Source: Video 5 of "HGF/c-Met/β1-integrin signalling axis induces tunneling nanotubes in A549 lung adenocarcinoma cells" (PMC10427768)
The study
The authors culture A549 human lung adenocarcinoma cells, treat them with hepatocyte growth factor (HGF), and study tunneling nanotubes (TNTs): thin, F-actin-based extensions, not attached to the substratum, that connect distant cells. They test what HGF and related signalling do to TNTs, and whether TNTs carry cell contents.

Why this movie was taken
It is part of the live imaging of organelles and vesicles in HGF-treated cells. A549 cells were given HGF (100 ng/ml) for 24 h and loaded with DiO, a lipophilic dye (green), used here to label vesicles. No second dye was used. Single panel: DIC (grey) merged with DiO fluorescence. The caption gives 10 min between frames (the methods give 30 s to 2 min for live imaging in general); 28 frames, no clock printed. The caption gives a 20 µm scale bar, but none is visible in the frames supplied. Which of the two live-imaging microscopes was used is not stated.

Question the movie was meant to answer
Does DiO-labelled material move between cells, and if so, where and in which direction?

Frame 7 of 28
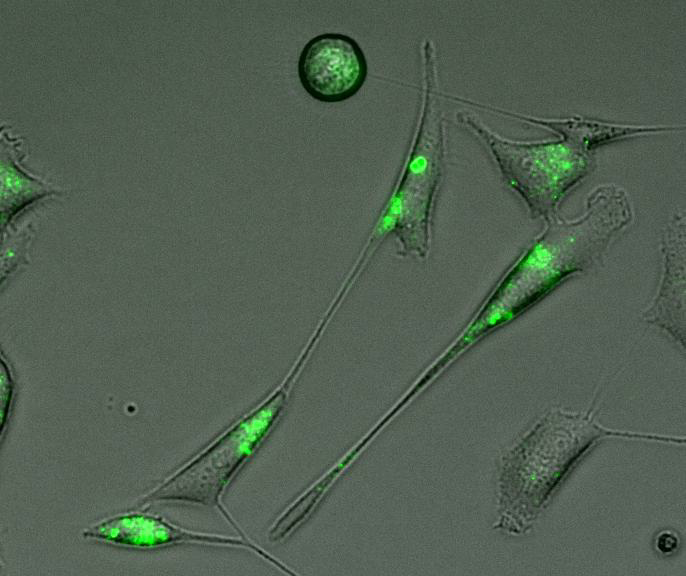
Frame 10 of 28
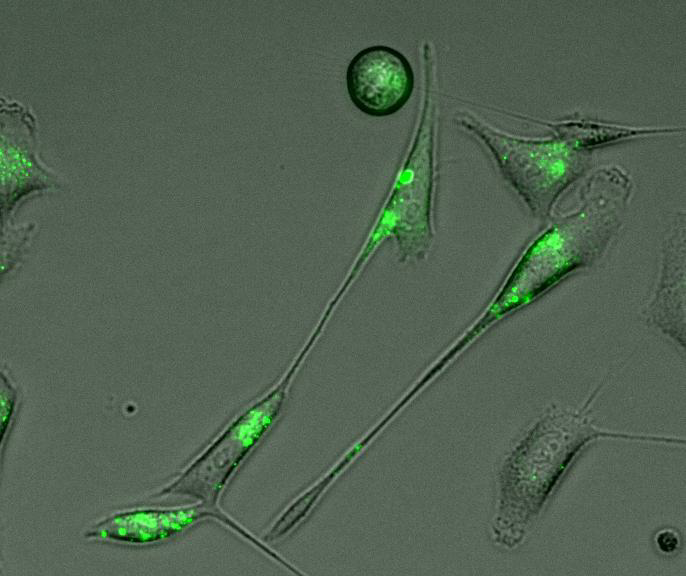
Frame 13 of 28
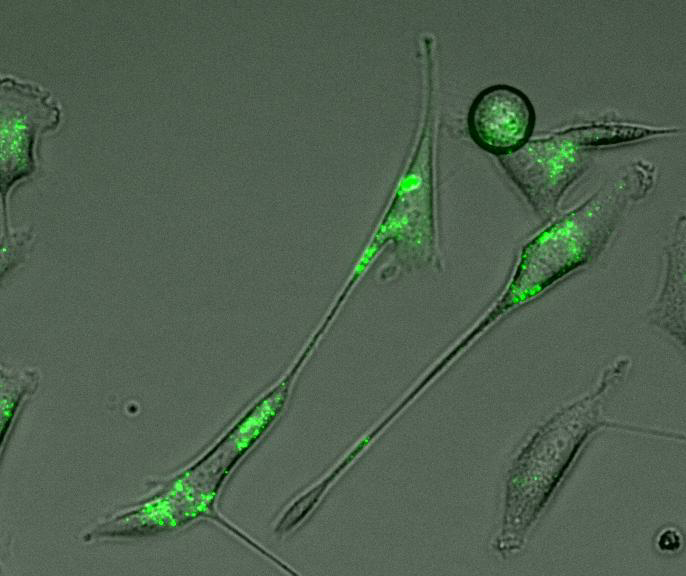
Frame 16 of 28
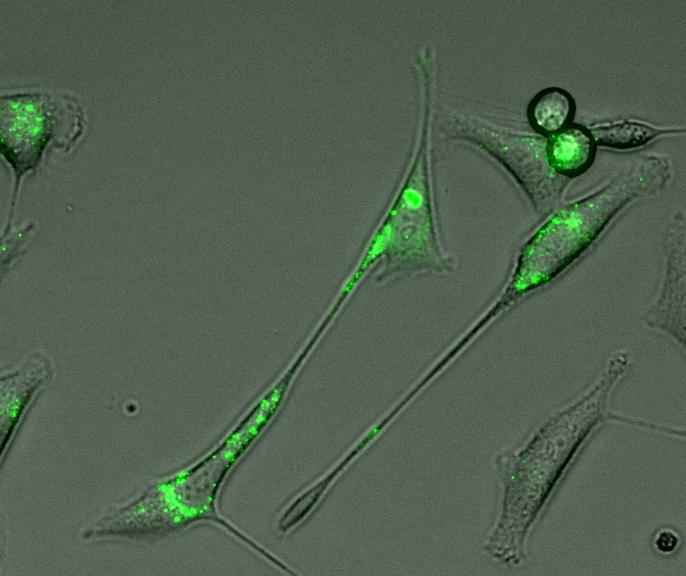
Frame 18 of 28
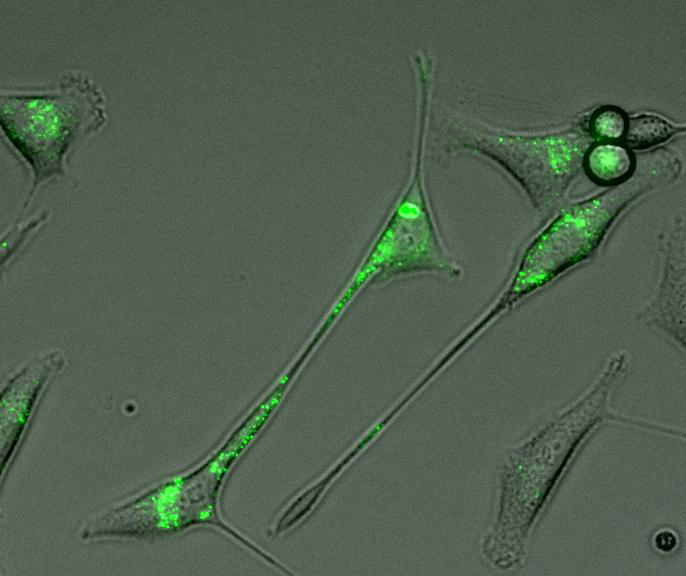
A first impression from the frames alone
Two vesicle-loaded bodies lose their border and pool DiO cargo inside one outline. In the frames, the lower left cell's DiO vesicles spread to the contact (8-10), crowd through it (11-13), and gather beside one clear, probably nuclear, zone. Its far tip becomes vesicle-poor (16-18). Dye leakage would not move almost the whole punctate load. Fusion, rejoining of incompletely divided sisters, engulfment, or one two-lobed cell from the start could explain it. Only one clear nucleus-like zone is obvious, which fits the two-lobed cell or a hidden second nucleus. This would be transfer by merging, and could be mistaken for TNT transfer in one-dye assays.

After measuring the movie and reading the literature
Vesicle-packed lobe merges into a neighbouring cell body
In one event of one movie made to show nanotube transport, a vesicle-packed body beside another cell body meets it at a forked tail, loses the border between them and pools its vesicles around the only nucleus that can be seen; whether this is one stretched cell pulling itself together or two cells fusing is untested.

No test here can count nuclei or show membrane fusion: the file has one dye, one plane and no nuclear label. What follows is one event in one movie.

The first reader saw two vesicle-loaded bodies become one. The pixels bear this out. For nine frames a lower-left body packed with DiO vesicles and a triangular nucleated body are separated by clear background. From frame 13 they share one outline and keep it to the end. The lobe's far end falls from about 0.23 of the pair's green signal to 0.00, the gap between the clusters fills to about 0.31, and total signal stays within -7% to +5% of frame 1. The cargo remains punctate, so leakage is ruled out.

The tools add the route. Each body has its own tail. Inside the field the tails first meet in frame 5, in a Y that climbs to the corner of the nucleated body by frame 9 as its thin link shortens from about 80 px to nothing. Vesicles fill the stalk (10), cross at the node (11), and the border disappears from the node outwards (12-13).

Cause is untested. I lean, at about one half, to a single stretched cell drawing in a lobe: one nuclear ring is seen after merging, and the opening starts at the fork. Video 4 offers one cell that seems to do the reverse, pinching off a mitochondria-filled lobe on a thinning neck; rejoining is not seen there. Three results go against this. The tails are separate in view in frames 1-4. The lobe holds about 60% of the dye. And my nucleus-size measure does not separate cleanly: up to 15.6 px in the lobe, 31-39 px in another cell, but 16.5-27 px in the merged body. Fusion, rejoining sisters and overlap therefore stay open, although no inner edge persists to support overlap.

No merging was seen in the three other movies viewed, only one of which is long enough to be a fair test. The paper describes Video 5 as two vesicles crossing a TNT, and Fig 3 shows no frame of it; the review history is silent. The nearest paper opened reports A549 hybrids with mesenchymal stem cells, mostly with two or more nuclei, and a TNT review says syncytia from TNTs are rare.

The event is real and unreported, but its likeliest reading, branch retraction, is ordinary. It is a caution that a one-dye 'pair' may be one cell.

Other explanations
(a) Fusion of two cells starting where their tails touch: about 0.2. For: two outlines, tails first seen to meet in frame 5, border lost; A549 forms hybrids with MSCs. Against: no second nucleus seen. (b) Sisters with an unsevered bridge re-merging: about 0.12. For: node-based opening, both DiO loaded. Against: no midbody, second nucleus or division seen. (c) Overlap or engulfment: about 0.14. For: single plane. Against: no inner edge or vacuole from frame 13; lobe cargo curls round the nucleus and the two clusters approach and mix after frame 20. (d) A detached anucleate fragment re-fusing: about 0.04; no detachment seen. (e) Dye leakage or imaging artefact: rejected; signal punctate and conserved.

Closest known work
Nearest opened: PMC3916343, spontaneous hybrids of RFP-MSC and EGFP-A549, 2.91% of the co-culture, most with two or more nuclei. Same: A549, content of two bodies mixing. Differs: other partner, two dyes, no HGF, two nuclei. PMC13105407 (opened), TNT review: TNTs rarely lead to multinucleated syncytia; syncytins implicated in TNT function in lines including A549. PMC4401649 (opened): endothelial cell self-fusion, zipper-like, in zebrafish vessels; same loss of a border within one cell, different geometry. PMC7590168 (opened) and PMC10071245 (opened): reviews of tumour cell fusion; the passages read show no forked-tail merging. Abstract only: PMC4844647, PMC5823655, PMC6702736. Left as new: a single filmed A549 example of bodies merging at a moving tail fork, in a movie presented as TNT transfer. Branch and tail retraction in migrating cells is established knowledge; ten title-and-abstract searches found no same case, a limited test.

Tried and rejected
Vesicle-free disc as a nucleus detector: first looked decisive, but not so on re-reading; merged-body frames 13-14 (16.5-17 px) and 28 (18 px) nearly overlap the lobe's frame 6 (15.6 px), at threshold 25 the merged body falls to 10-14 px in frames 13, 14, 24 and 28, and the frame 26 disc is not on the nucleus. Tail-thickness test: the remaining shaft is not the sum of both tails, but DIC is non-linear and frames 20-24 missed the shaft. A clear zone moving with the lobe in frames 11-13 was considered as a hidden second nucleus; it is small and cannot be followed after frame 14, so not excluded. Dye leakage and display artefact rejected. A check failed and a check failed in part; the tail profiles were rerun in a check.

